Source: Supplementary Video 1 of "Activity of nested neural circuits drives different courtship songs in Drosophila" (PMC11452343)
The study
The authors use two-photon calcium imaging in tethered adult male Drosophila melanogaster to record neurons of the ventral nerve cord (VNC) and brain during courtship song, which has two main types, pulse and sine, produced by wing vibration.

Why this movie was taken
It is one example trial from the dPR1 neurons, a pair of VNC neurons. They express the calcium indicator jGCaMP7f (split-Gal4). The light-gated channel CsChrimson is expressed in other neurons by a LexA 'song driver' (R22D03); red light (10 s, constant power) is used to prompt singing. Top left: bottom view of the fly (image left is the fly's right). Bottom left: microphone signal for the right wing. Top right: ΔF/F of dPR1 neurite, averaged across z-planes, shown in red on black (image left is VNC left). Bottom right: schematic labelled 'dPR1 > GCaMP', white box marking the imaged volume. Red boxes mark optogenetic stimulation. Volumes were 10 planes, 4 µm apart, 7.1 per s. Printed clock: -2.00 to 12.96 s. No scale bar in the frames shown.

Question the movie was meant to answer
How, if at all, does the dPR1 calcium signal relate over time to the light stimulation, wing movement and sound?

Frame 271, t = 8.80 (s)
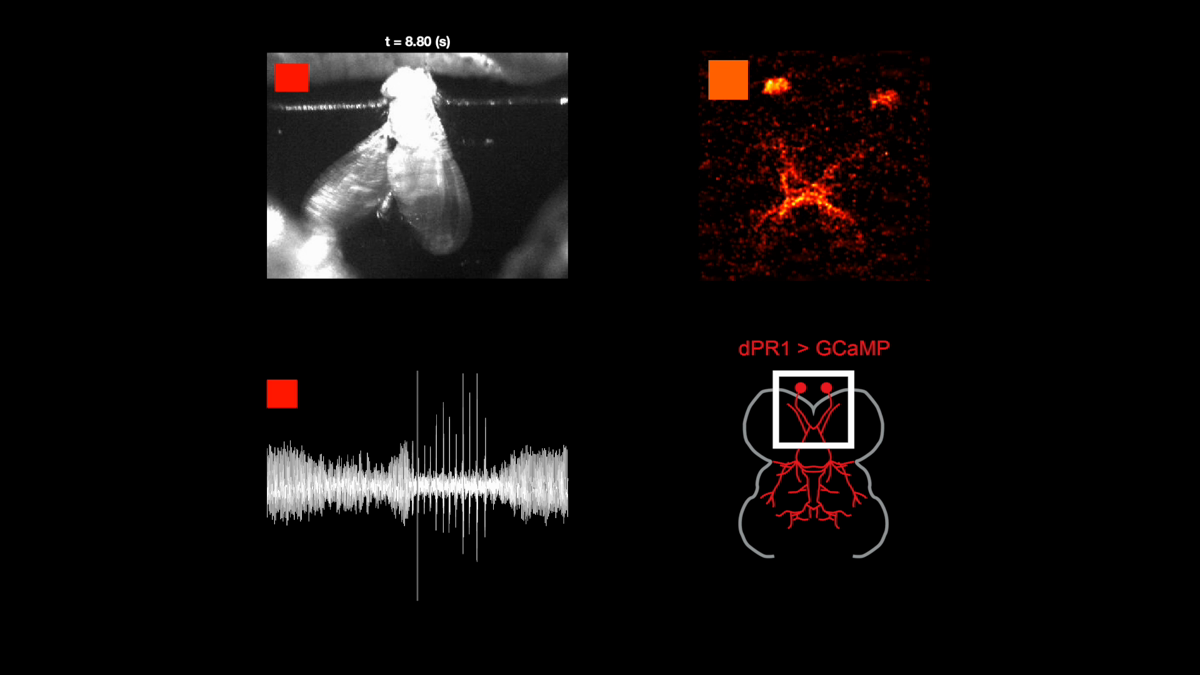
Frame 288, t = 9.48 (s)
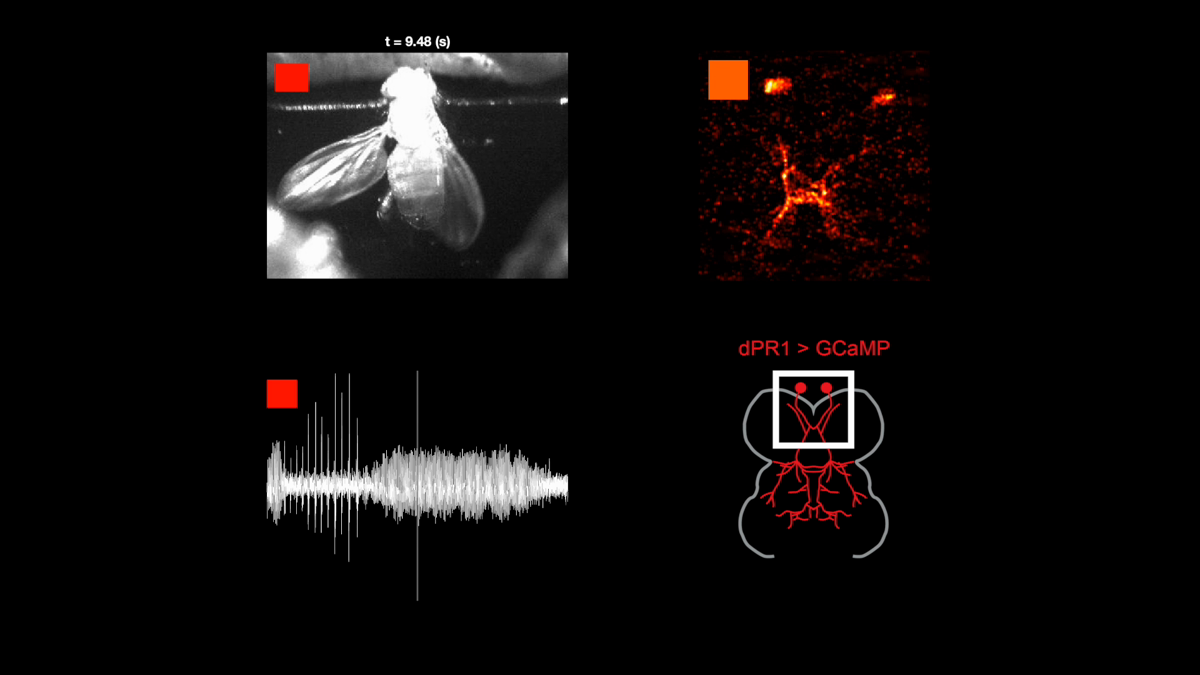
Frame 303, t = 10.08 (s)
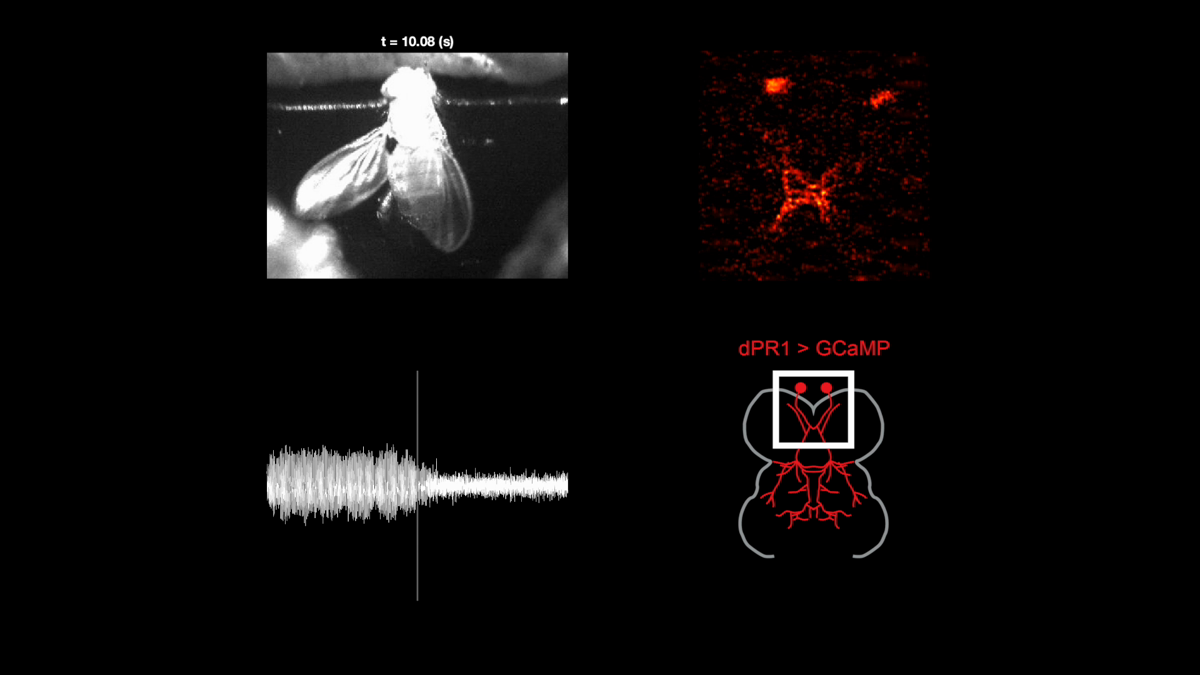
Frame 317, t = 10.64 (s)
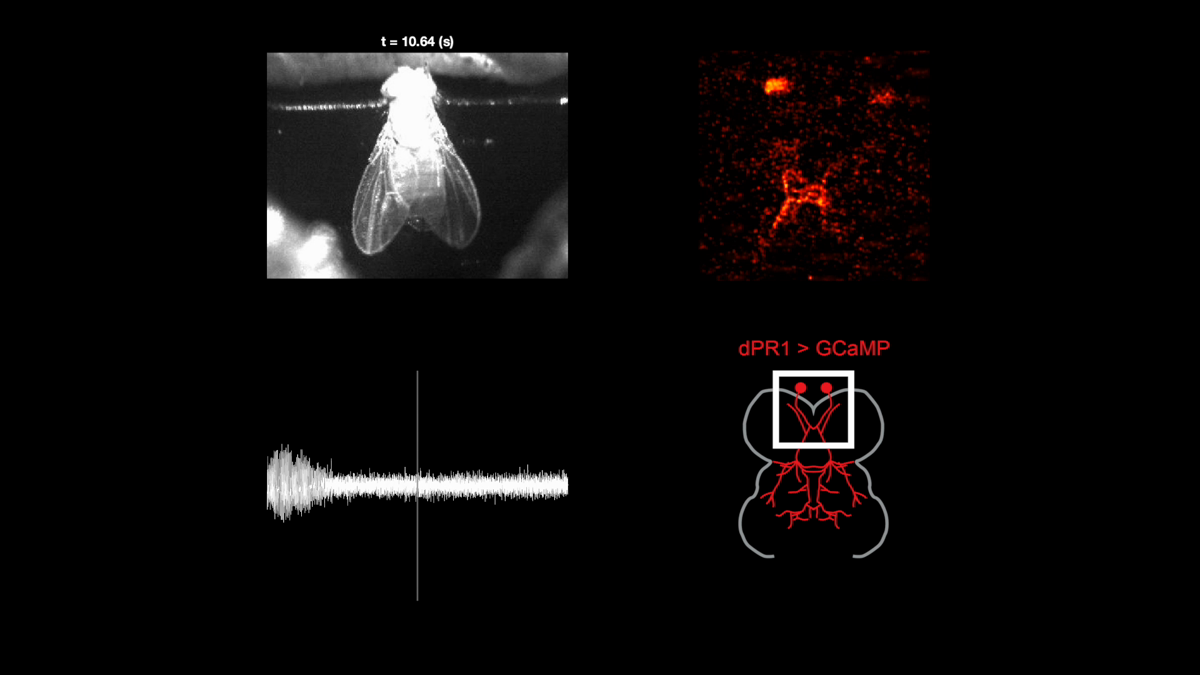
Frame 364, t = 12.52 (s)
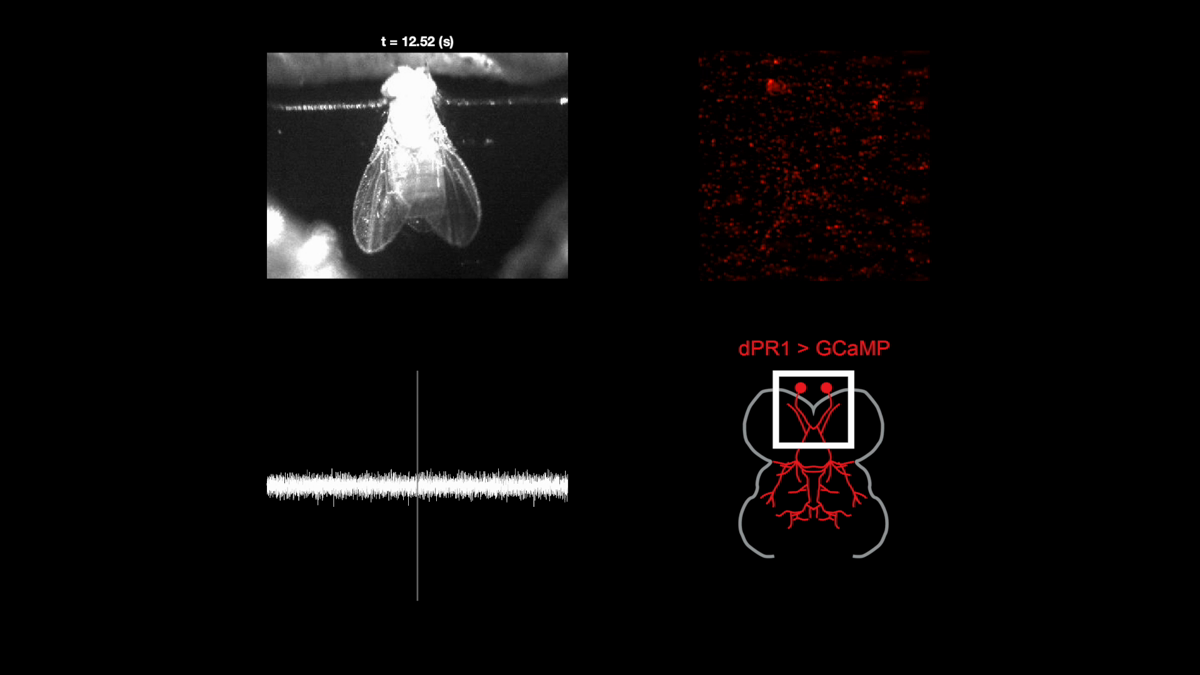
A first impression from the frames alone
Silent dPR1 rebound after light offset, without recorded pulses. Seen: dPR1 is low in the last hum. From about 10.16 s its branches return, reaching roughly 60% of the pulse-train level by 10.28-10.36 s, after the stimulation box has gone and with no pulses at the right microphone. The wings snap back at 10.24 s and blur briefly at 10.28 s. Inference: this could be post-inhibitory rebound on release from sine-linked inhibition, a wing-folding command, or an aborted pulse command that never became sound. The last sine bout was already about as long as the previous one, so a sine-to-pulse switch may have been due anyway.

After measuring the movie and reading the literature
Pulse-song neuron brightens once more without recorded pulses
In one trial of one fly, a pair of nerve-cord neurons that is normally active during pulse song brightened once more as the stimulating light went off and the hum faded, while the wings folded and flicked and the right-wing microphone showed no clear pulse.

The tests that would give a cause could not be run: repeated sine-ended and pulse-ended offsets, the left microphone, muscle or membrane recording, and a calcium-insensitive channel. The one other sine-ended dPR1 trial I could see, Fig. 1h, shows no bump. So this is 1 of 2 visible offsets, in one movie.

What is seen is solid. dPR1 normally brightens with pulse song and fades during sine hum. The stimulating light goes off during a hum that fades by about 10.16-10.2 s. As it fades, dPR1 rises over two 0.14 s volumes from 0.164 to 0.238, then decays; scatter is 0.005-0.008. Four branches, the crossing and both cell bodies rise, and registration keeps the bump. The first volume also carries a small image shift and background rise, but the peak comes after these mostly return.

The right microphone shows no clear pulse after 10.2 s, although its maximum (31.8 px) marginally exceeds the quiet maximum (31.4), so a very weak pulse is not excluded. Sixteen of 17 comparable upward steps lie near a sound peak; grouped, about 9 of 10 episodes do, and this is the exception. Those limits were set after seeing the data, and three matched peaks are end-of-hum swells.

The wings were not still. The right wing retracts as the bump begins, both are largely folded by 10.20 s, and both blur at 10.28 and 10.40 s. At about 6.2, 7.3 and 8.7 s dPR1 also rose at the end of hum, about 0.1 s before clear pulses. At 7.32 s, the one switch viewed frame by frame, the wings nearly folded and pulses were weak. The final hum was about as long as the previous one. The simplest account is an aborted pulse phase (about 45%). Post-inhibitory rebound and a wing-return command remain open, about 20% each.

The nearest paper is the source itself, which reports dPR1 rising when sine switches to pulse. What is left as new is one such rise without clear recorded pulses. The source does not analyse sine-to-silence, and its decay fit begins after a gap following light-off. Its mean traces have small shoulders that cannot be timed. Fig. 2 and Extended Data Fig. 4, dPR1 under a different driver, were not opened because the calls ran out. The other three movies cannot test the event.

The authors' many trials, with both microphones and video, could settle it.

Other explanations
Post-inhibitory rebound on losing sine-linked inhibition, about 20%. For: timing; published rebound model, with rebound pulse after TN1 activation (PMC10600009). Against: Fig. 1h has no bump; the source argues against that model and finds dPR1 decay in sine like decay after offset. Overlaps with the aborted switch; calcium alone cannot separate them.
Wing-fold or flick command, or wing feedback, about 20%. For: folding and flicks coincide with the bump, and one earlier retraction viewed in detail also does. Against: the source reports little effect of wing removal under pIP10 stimulation (text only), which weakens feedback, not a motor command.
Pulses too weak for, or out of reach of, the right microphone, about 7%. For: both wings blur; trace marginally above the quiet maximum; the left microphone is not shown. Against: both wings largely folded.
Motion, focus or light artefact, about 5%. For: x shift and background rise at 10.16 s; no calcium-insensitive channel. Against: peak at 10.28 s after these mostly return; all branches and both somata; survives registration.
Remainder: none of these.

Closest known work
Nearest: PMC11452343 (source, opened): same neuron and assay; dPR1 rises when sine switches to pulse. Left as new: one such rise at the end of sine without clear recorded pulses, as light ends.
PMC10600009 (opened passages): rebound sine after pIP10 and rebound pulse after TN1 activation, with mutual inhibition and post-inhibitory rebound. Same: a song-mode switch after light-off. Differs: audible song and TN1 imaging; dPR1 is said (data not shown) to track the pIP10 stimulus, which does not favour a dPR1 rebound.
PMC12407689 (opened passages): wing waggling; activating dPR1, pIP10, pMP2 or TN1 never elicits it, which speaks against dPR1 driving that movement, though flick and waggle are not the same.
PMC10312520 (opened): no match for the words searched.
PMC12559195 (abstract only, not opened): song neurons also drive substrate vibrations, a possible non-airborne output.

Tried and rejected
Repeated frames: the 3-4 frame steps are the 7.1 Hz volume rate.
Saturation and colour map: map inverted, none saturated.
Displacement: registration and dilated ROI keep the bump; focus change cannot be fully excluded.
Hidden pulses: the stitched trace shows pulses elsewhere, including weak ones at 7.4-7.6 s, and none detected after 10.2 s, but a very weak one is not excluded.
TN1A-2 offset as control: a small rise at 10.04-10.12 s (0.230 to 0.245) within its ordinary fluctuations, fly not singing; uninformative.
Pan-neuronal movies: end before offset.
'Silent' and 'rebound' in the first reader's title: narrowed, since the wings move, one microphone is shown and no mechanism is tested.

